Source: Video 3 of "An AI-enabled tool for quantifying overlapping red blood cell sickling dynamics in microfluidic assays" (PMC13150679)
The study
The authors film red blood cells from homozygous sickle cell disease patients in a two-layer PDMS microfluidic device, and develop software to segment, classify (healthy or sickled) and count the cells, including touching and overlapping ones.

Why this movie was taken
It is the densest of three suspensions from one patient (overlap rate 0.501; HbS 86.3%; no drug mentioned for this sample). Single-panel, unstained brightfield, 60x oil objective, 25 °C; grey levels are optical contrast only. Hypoxic gas (2% O2, 5% CO2, balance N2) is supplied through a gas channel above the cell channel. Recordings were acquired at 4 frames per s and analysed over 0 to 120 s; how this file's frames map to real time, and when the gas changes, is unsure. No clock or scale bar.

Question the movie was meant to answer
Does red cell shape change during the recording, in which cells and when, and can individual cells be told apart in a crowded field?

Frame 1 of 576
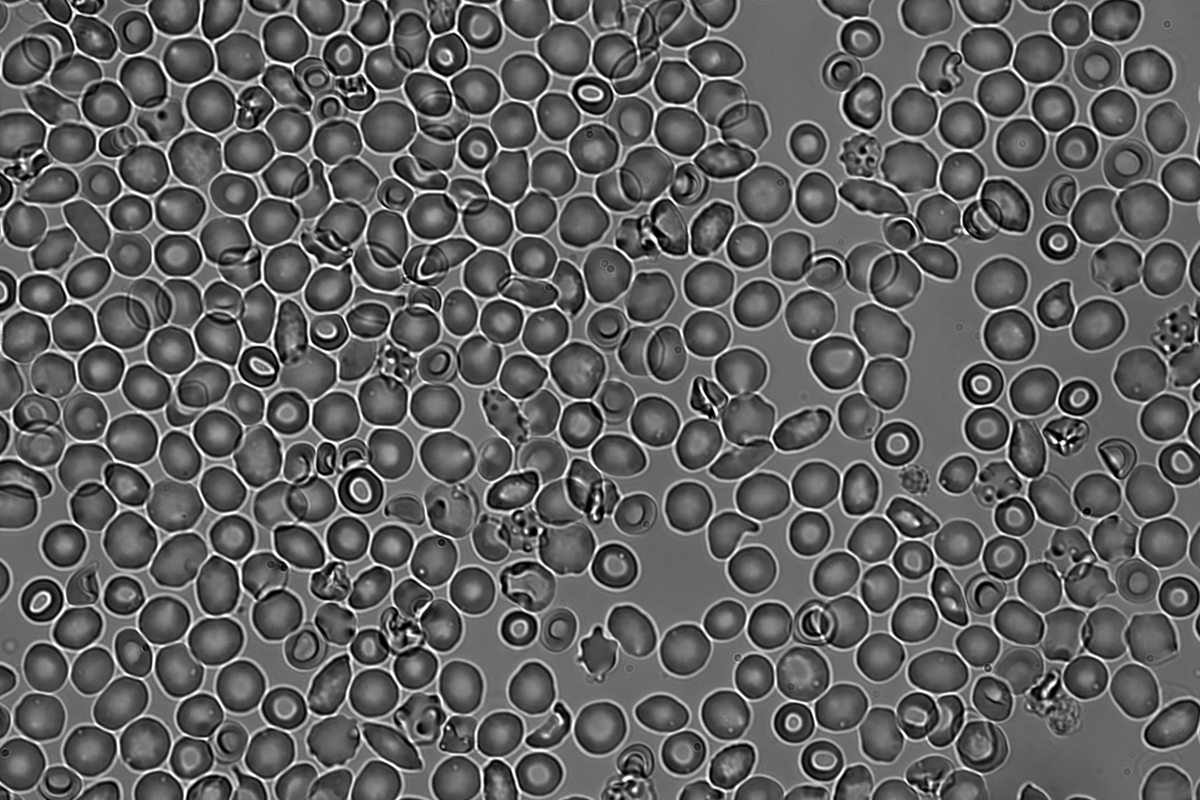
These red cells from a patient with sickle cell disease are little more than bags of concentrated haemoglobin, mostly HbS (86.3%), inside a flexible membrane and spectrin skeleton. From other work, oxygenated HbS stays dissolved and the cell remains soft. When oxygen is lost, the β6 valine of one tetramer docks into a hydrophobic pocket on another, and after a nucleation delay stiff fibres grow and distort the cell. That delay depends very steeply on haemoglobin concentration, so dense, dehydrated cells should sickle earliest. Here hypoxic gas diffusing through the PDMS is meant to pull oxygen out and expose those cell-to-cell differences.

At this moment most cells are not sickled: they are smooth, round to oval discs, some with a central dimple, and crowded neighbours flatten against each other into polygons, which suggests they are still deformable. The population is already mixed, though. A minority are elongated or pointed, possibly irreversibly sickled cells with permanently remodelled membranes, while others are knobbly or folded. A single frame cannot show whether these shapes predate hypoxia, and some narrow profiles may be tilted discs. Where cells overlap, both outlines often remain traceable through the translucent cytoplasm, but the tightest clusters are ambiguous.

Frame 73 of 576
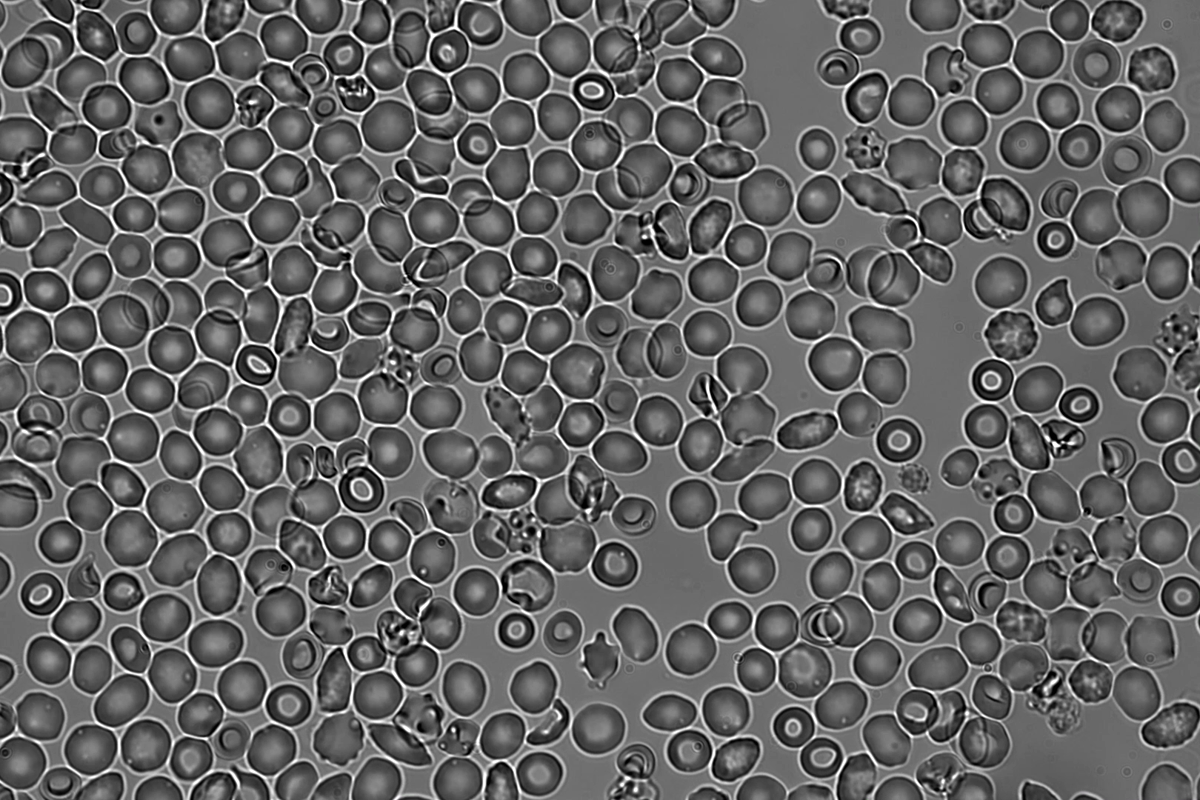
The first wave of sickling has begun: a scattered minority of cells have probably passed their nucleation delay and are filling with HbS fibres. Several smooth discs, mostly in the looser part of the field, are now mottled inside, and one isolated disc beside the open gap has become scalloped all round. An oval cell in the packed sheet has also turned mottled. These cells stay smooth for most of the interval and change only near its end, as expected if slow nucleation is followed by explosive fibre growth.

Knobbly rather than crescent shapes suggest many short fibre domains per cell, which in other work goes with fast deoxygenation. Crenation is an alternative for the scalloped disc, but does not easily explain the internal mottling. Immediate neighbours remain smooth, so cell-intrinsic differences such as haemoglobin concentration or HbF probably set the order. The excess in looser areas could reflect faster local oxygen loss, though numbers are small. Most knobbly and pointed cells seen at the start have kept their shapes, so those predate this wave.

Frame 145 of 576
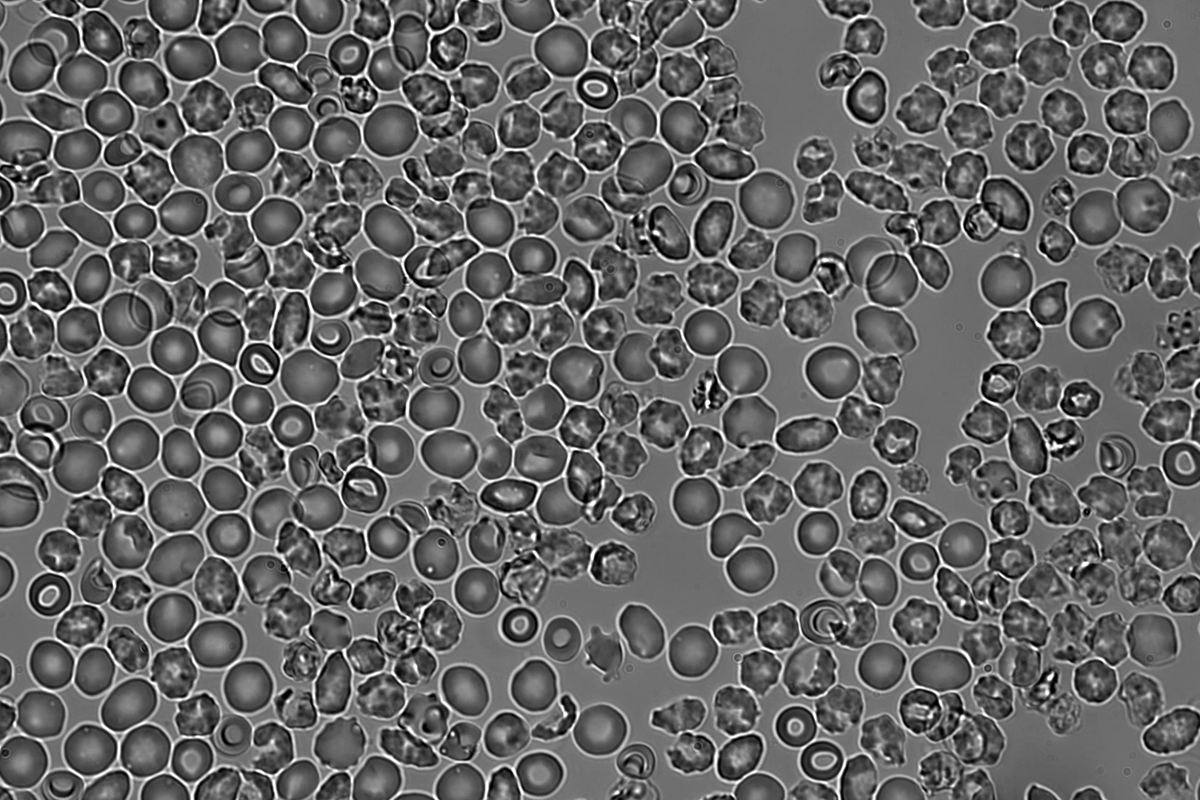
Sickling has become a population-wide wave: many cells have crossed from dissolved HbS to a polymer-filled interior, and most cells in the looser field are now mottled and jagged. The packed sheet lags, with conversions spreading through its near side while many cells at the far side stay smooth. This strengthens the earlier hint that local oxygen loss matters. Crowded haemoglobin is probably a larger oxygen store to empty, although uneven gas delivery could give the same gradient.

Each cell switches abruptly at its own moment, and large smooth discs persist beside fully distorted neighbours. These holdouts may have more dilute haemoglobin or more HbF. The scalloped disc beside the gap, already mottled when it changed shape, keeps both its lobes and its internal texture, as an HbS gel would and simple crenation need not. A spotted, already abnormal cell in the sheet also crumples, so it probably still held polymerisable HbS.

Stiffened cells lose their smooth polygonal contacts, and their internal texture makes overlapping outlines harder to trace.

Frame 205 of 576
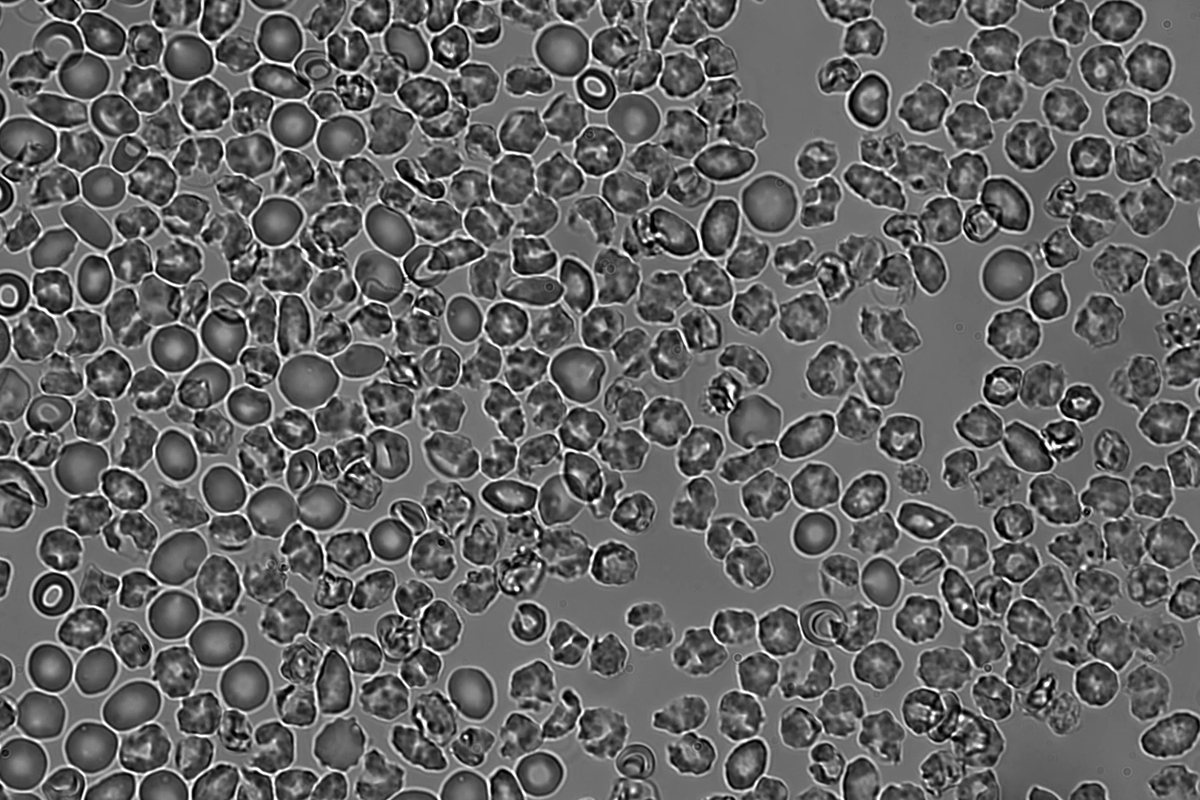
The sickling wave now carries most of the packed sheet across the polymerisation threshold, so the sheet is catching up with the looser field. That fits a delay in local oxygen loss better than a different kind of cell; smooth discs remain commonest in the sheet's far corner. A few large discs bordering the gap still resist among mottled neighbours, so intrinsic protection, perhaps dilute haemoglobin or HbF, probably matters too.

Many discs and deeply dimpled cells crumple abruptly, but some large, pale cells reveal the steps. A dark, textured patch appears at one place inside a still-rounded outline, spreads through the cell in about 15 to 20 frames, and only then does the membrane collapse onto it. HbS polymer probably grows outward from one or a few nucleation sites before it buckles the skeleton. One large cell carrying fine specks since the first frame converts in this way too, so its specks were not early polymer. Several converted cells cover less area and lose contact, opening irregular spaces in the sheet.

Some elongated cells do not crumple. One beside the gap has instead lost the lumpy outline it had at the start and is now smooth-edged, as if polymer filled and stretched a wrinkled membrane, so shape alone may miss polymerisation. I see no clear recovery.

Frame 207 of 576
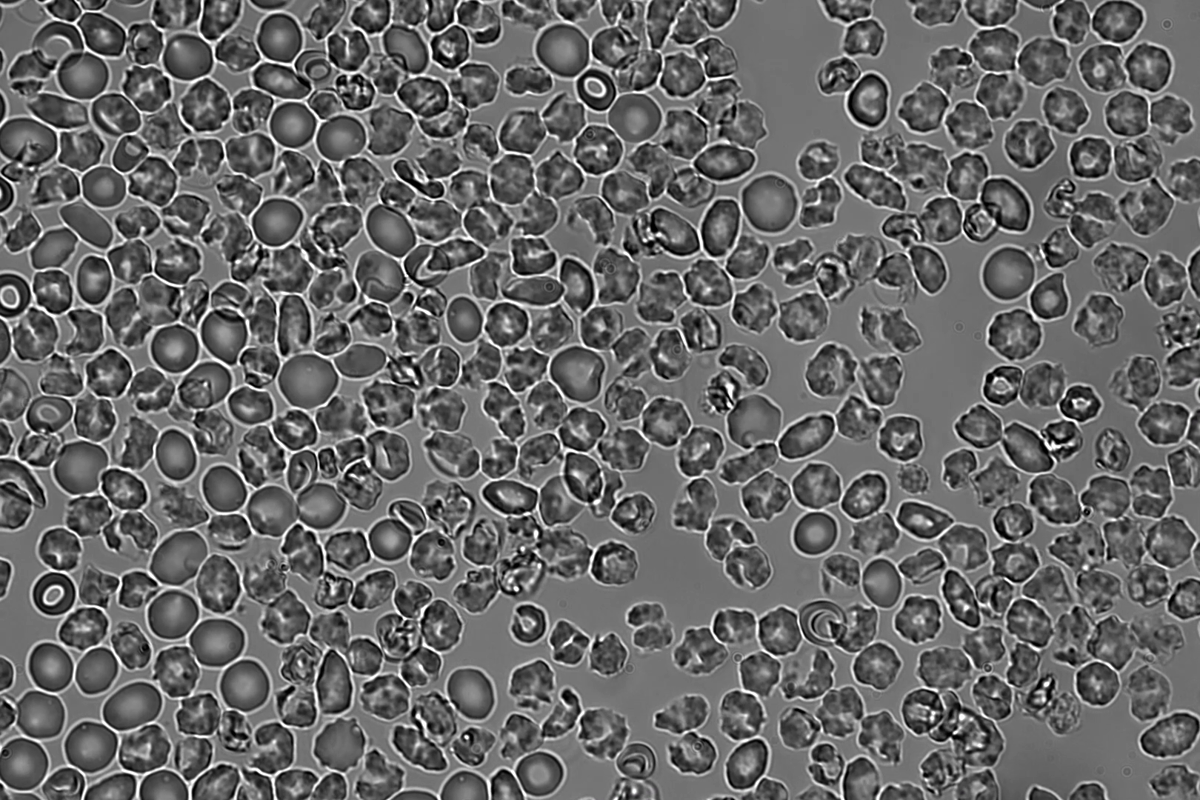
The red cells hold their state over these two frames, and I cannot identify a new conversion or a recovery with confidence. The already sickled cells keep the same scalloped outlines and the same internal mottling, as expected if HbS fibres have set into a stiff gel that locks each cell's shape. The smooth discs in the sheet's far corner and the few large ones bordering the gap also persist beside distorted neighbours, so these holdouts have not yet visibly polymerised.

The population-wide wave is therefore slow compared with this step, probably because each remaining cell is still waiting out its own nucleation delay or is protected by dilute haemoglobin or HbF. So short a pause does not show that sickling has reached a plateau.

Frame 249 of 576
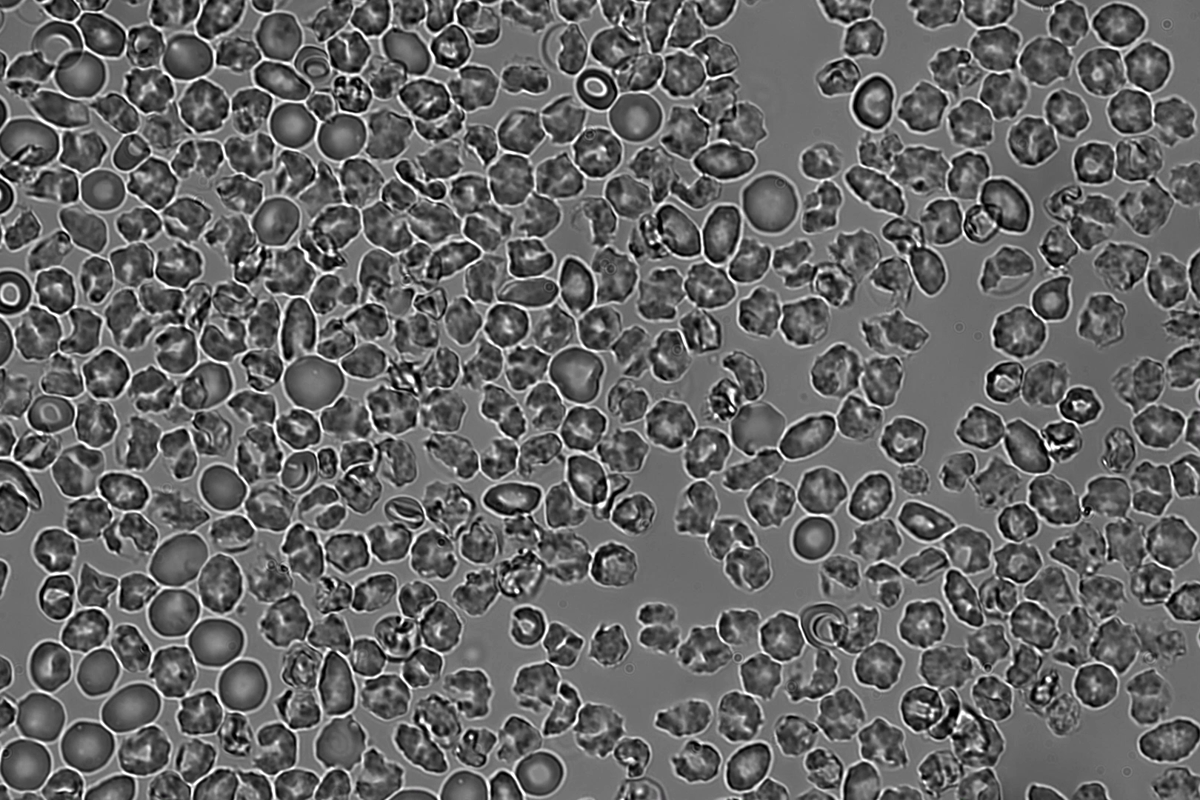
The sickling wave is still advancing, so the last short pause was not a plateau. In the packed sheet, holdouts cross the polymerisation threshold one by one. Smooth discs stay unchanged, then crumple over a short step, and two touching discs convert at clearly different moments. This again fits slow, cell-specific nucleation followed by rapid fibre growth. One large disc first becomes patchy and then folds into lobes, and a deeply dimpled cell loses its round dimple late.

Beside the gap, one large disc has converted while its round counterpart persists. The converted cell keeps a pale crescent next to its mottled mass, as does one near the top of the sheet. Polymer growth has probably drawn haemoglobin away from part of the cell.

A smooth elongated cell also turned mottled and shrank in outline, so at least some such cells were holdouts rather than already gelled. The sheet's far corner stays mostly smooth, consistent with delayed oxygen loss there. No converted cell clearly recovers.

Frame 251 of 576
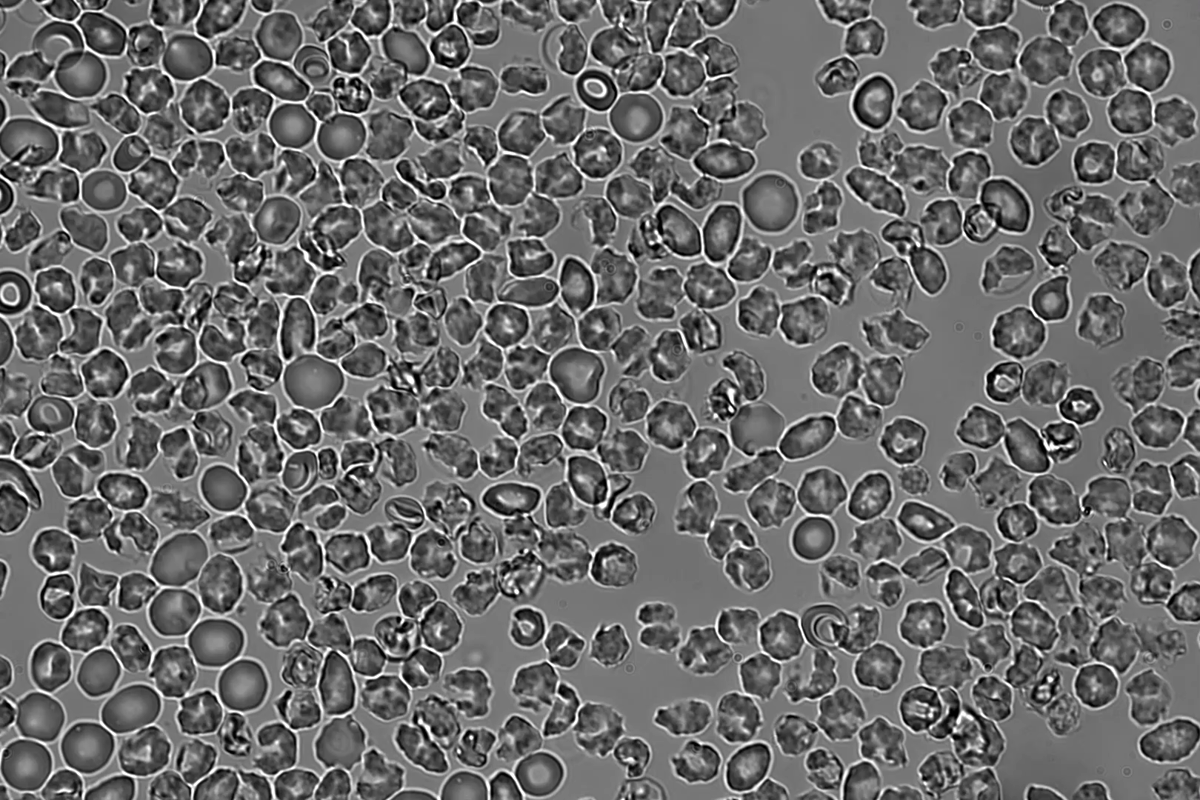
The red cells essentially hold their state over these two frames, with no complete new conversion or recovery that I can identify. Sickled cells keep the same lobes and internal mottling, consistent with HbS gels that already hold their shapes. The large smooth discs in the sheet, beside the gap and in the far corner also persist, so they have not visibly polymerised.

One rounded cell within the sheet, already unevenly shaded, looks slightly patchier and more angular by the end. It may be starting to gel, but the change is too small to call a conversion. Its smooth neighbours do not follow, which would fit nucleation occurring separately in each cell.

As in the earlier short pause, so brief a step cannot show whether the remaining discs are protected or still waiting to nucleate.

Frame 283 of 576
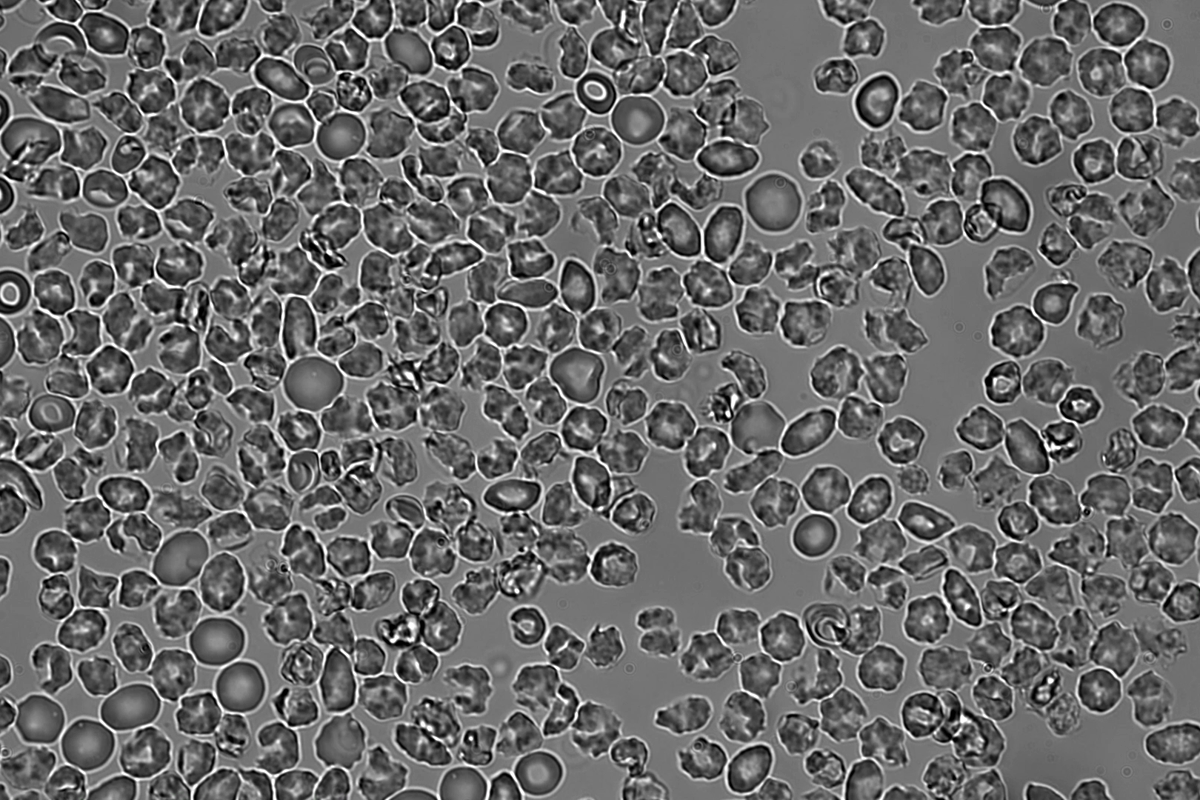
The sickling wave is now breaking into its remaining holdouts, including some in the sheet's far corner. Several discs there have turned mottled beside neighbours that stay smooth, so this corner was at least partly delayed rather than protected. The patchy cell flagged last time did convert: it coarsens and shrinks early in the interval.

The cells take two paths. One large disc stays smooth almost to the end, then crumples, as expected if slow nucleation is followed by rapid fibre growth. Two others instead gain an off-centre pale patch that sharpens over several steps while their outlines stay rounded. HbS gel is probably growing from one side and displacing haemoglobin or indenting the membrane. A disc touching one of them remains smooth, so conversion is not simply passed on by contact.

The earlier pale crescents beside the gap and near the top have largely disappeared, perhaps as membrane collapsed onto the gel. The largest discs still resist, and I see no clear recovery.

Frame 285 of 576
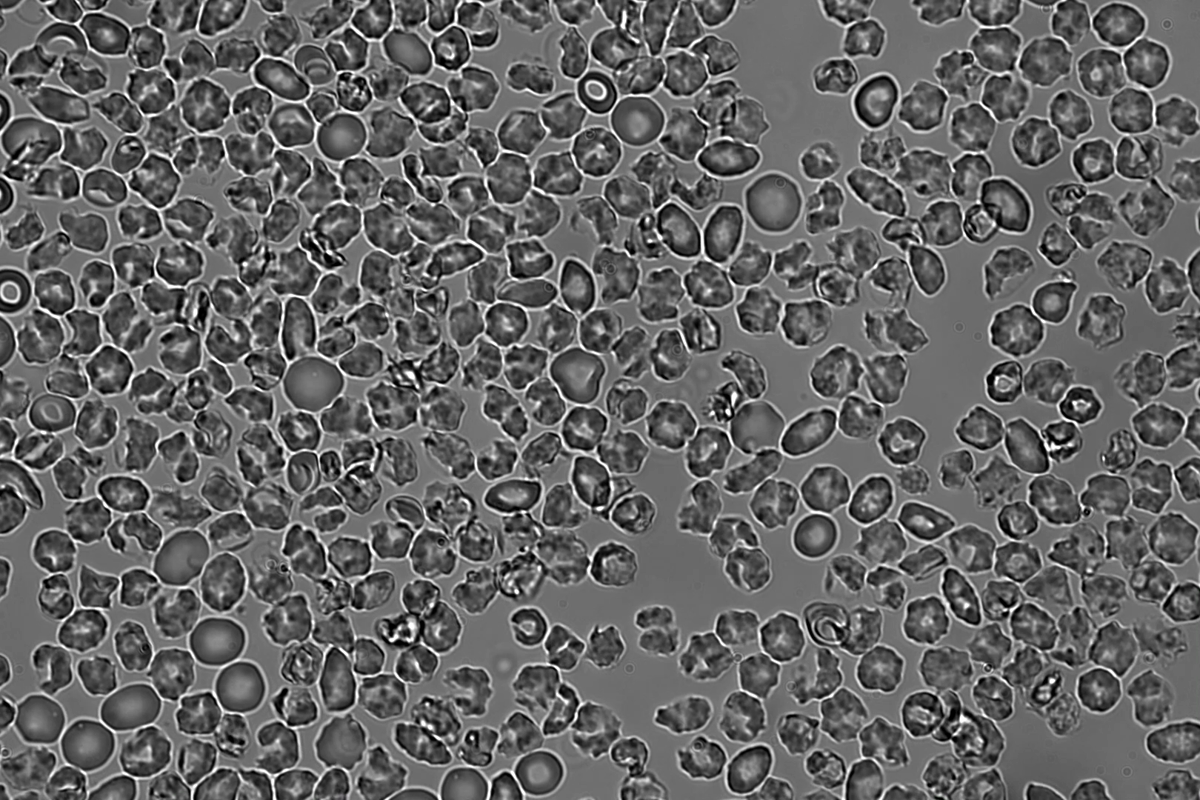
The red cells hold their state over these two frames, and I can identify no new conversion or recovery. The mottled cells keep the same lobes and internal texture, consistent with HbS gels that already fix their shapes, and the large smooth discs in the sheet, beside the gap and in the far corner remain unmarked.

One large cell at the sheet's edge toward the gap keeps a notched outline and an unmottled interior with a faint, paler three-sided centre. Its notch was already visible by frame 73, when the cells touching it were still smooth, and has deepened since. Pressure from stiffened neighbours therefore cannot be its only cause. The cell may have a locally weak or folded membrane, or a very slow local gel; mottling would favour the second.

With few unconverted cells left, quiet steps like this should become commoner, so the pause does not show that the remaining discs are protected rather than still waiting to nucleate.

